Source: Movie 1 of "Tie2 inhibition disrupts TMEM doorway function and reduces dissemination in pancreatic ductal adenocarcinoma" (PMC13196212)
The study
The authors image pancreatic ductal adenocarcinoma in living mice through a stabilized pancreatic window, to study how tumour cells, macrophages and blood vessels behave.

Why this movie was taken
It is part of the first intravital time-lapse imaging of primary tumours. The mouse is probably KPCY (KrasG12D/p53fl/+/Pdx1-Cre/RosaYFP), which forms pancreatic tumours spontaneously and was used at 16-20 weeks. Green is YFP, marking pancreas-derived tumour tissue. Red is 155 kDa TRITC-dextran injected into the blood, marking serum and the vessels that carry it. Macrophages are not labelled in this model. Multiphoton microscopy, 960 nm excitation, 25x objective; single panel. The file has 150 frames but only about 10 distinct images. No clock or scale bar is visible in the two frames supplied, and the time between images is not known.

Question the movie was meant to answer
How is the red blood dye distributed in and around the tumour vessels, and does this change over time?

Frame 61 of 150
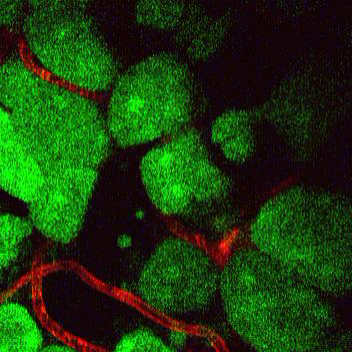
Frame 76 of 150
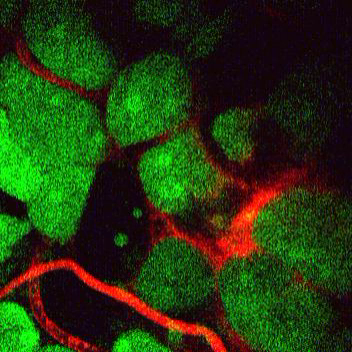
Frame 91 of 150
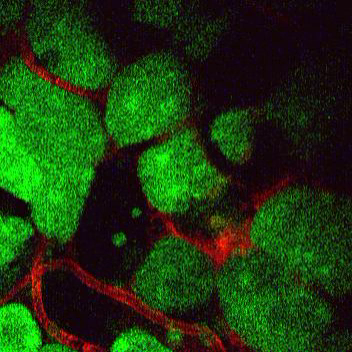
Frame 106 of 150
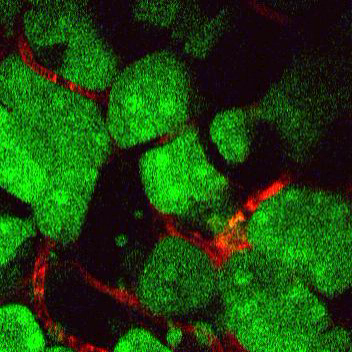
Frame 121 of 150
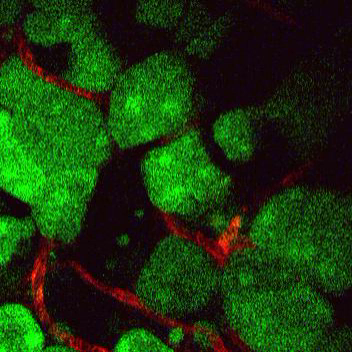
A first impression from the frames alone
A single abrupt, local dextran escape that clears over several images. Frames: the wedge beside the junction is nearly empty at 61. At 76 broad, intense dextran fills the space between the nests, with weaker dextran along nest borders. It is much reduced at 91, mostly vessel-shaped at 121, and absent from the stroma at 136. Nest outlines barely change from 61 to 76, so focus alone explains it poorly. Established: brief vascular openings are reported in this mouse model (PMC9198798). Inference: endothelium opened at one junction and then regained its barrier. A transient perfusion surge or vessel dilation could contribute, and one peak image cannot show the start or the duration.

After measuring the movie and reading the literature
Known brief dye leak beside a tumour vessel
In the one event in this movie, blood dye spreads into the gaps between tumour lobes in a single image and mostly clears over the next few; the paper itself shows and plots this event, and whether the vessel wall opened and resealed is not directly tested.

No endothelial label or depth series exists for this field, so a vessel opening and resealing is inferred. What is seen is one event in one field: a large blood dye appears between the tumour nests in the sixth of ten images, then mostly disappears. It is the event the movie was published to show.

The 150 frames are ten images held 15 frames each. Stroma beside the right-hand junction stays at 25-29 grey levels for five images, jumps to 87, then reads 41, 54, 27 and 25, while a dark corner never changes. All six gaps measured rise together and fall in the next image. Two vessels elsewhere do not brighten, which argues against gain or a systemic bolus.

Focus was the main worry. Nest correlation beside the junction does dip at the event, to 0.938 from 0.951-0.968. With the dye pixels masked and a one-pixel shift corrected it is 0.948, within the earlier range. Escape from the vessel is therefore the best explanation, at about 75%.

The first reader's account needs three amendments. Clearance is not smooth: there is a rebound at image eight, coinciding with a clear plane change (masked correlation 0.849). Its gain sits in a few compact patches while the rest of the event area fades, so a second escape is not favoured, though not excluded. Second, the lower long vessel also became uniformly bright in image six without widening, so a flow surge or dye-rich plasma may have accompanied the event. That rests on one image and gives no order. Third, faint dye also appears along the lower vessels, and nest interiors rise slightly.

The paper's text cites this movie for transient, localized extravasation. Figure 1A arrows the wedge, and its graph matches my curve at r = 0.99 from values read by eye. The graph includes the rebound, which coincides with the plane change. Its panel times appear one image out of step with the graph. Figure 4A supplies endothelial staining with extravascular dextran, but in fixed tissue elsewhere.

A like event occurs in one of three other movies opened, where overall red also fades; the other two do not test it. The nearest other paper opened, PMC9198798, reported such openings in 2 of 6 tumour-bearing mice of this model and 0 of 5 controls.

Verdict: confirmed and already in the source paper. What remains is a caution about the later part of the plotted curve and one unexplained brightening.

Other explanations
1. Local flow or pressure surge. As sole cause about 15%; as contributor perhaps 40%. For: one lower vessel turns from striped to uniformly bright (profile peaks 117 to 226 and 103 to 220) with unchanged width (9 and 11 px), fitting dye-rich plasma, not dilation. Against as sole cause: dye lies in clefts outside vessel shapes.

2. Focus shift bringing a large vessel into plane, about 8%. For: the uncorrected local correlation dip at image 5 to 6. Against: the corrected value is ordinary and the dye follows nest borders. A plane change does occur later: at image 7 to 8 the masked correlation falls to 0.849 even after shift correction, and the far-left feeder drops 88 to 47. Values from image 8 on are therefore contaminated, including the timing of the final clearance.

3. Global bolus, gain or repeated-frame artefact, about 2%: two control vessels and the dark corner stay flat.

4. A second escape at image 8: not favoured. Three compact components hold 94% of the bright gain (largest 54 x 15 px, 58%), while the other event pixels fall by 3.1 levels on average. That fits dye in a vessel or a shifted plane. It is not excluded: the components are short and two of the three lie in the wedge, so I no longer call the rebound simply intraluminal.

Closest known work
PMC13196212 (source, opened): the same event, shown and plotted. Left over: the same-time lower-vessel brightening, not mentioned in the passages read.
PMC9198798 (opened), nearest other paper: same mouse model, dye and window; transient openings with rapid clearance in 2 of 6 KPCY mice and none of 5 non-tumour mice; Fig. 6c caption describes two successive peaks. Its figure was not viewable.
PMC12399421 (opened): describes such openings in breast tumours, with macrophage VEGF-A and tumour CSF-1.
PMC4560669 (original breast report): not in the open collection, so not read.
Searches for vascular bursts and for flow surges with leakage found nothing closer.

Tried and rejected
Rejected as main cause of the peak: drift, repeated frames, gain or systemic bolus, dilation of the lower vessel. Focus change at image 5 to 6: the raw local correlation suggested it, the masked and shift-corrected one did not. Narrowed: my earlier statement that the image 8 rebound is dye inside vessels; it is compact, but its location is not settled. Could not run: depth, endothelial barrier, second dye, macrophage contact, order of flow surge and opening.

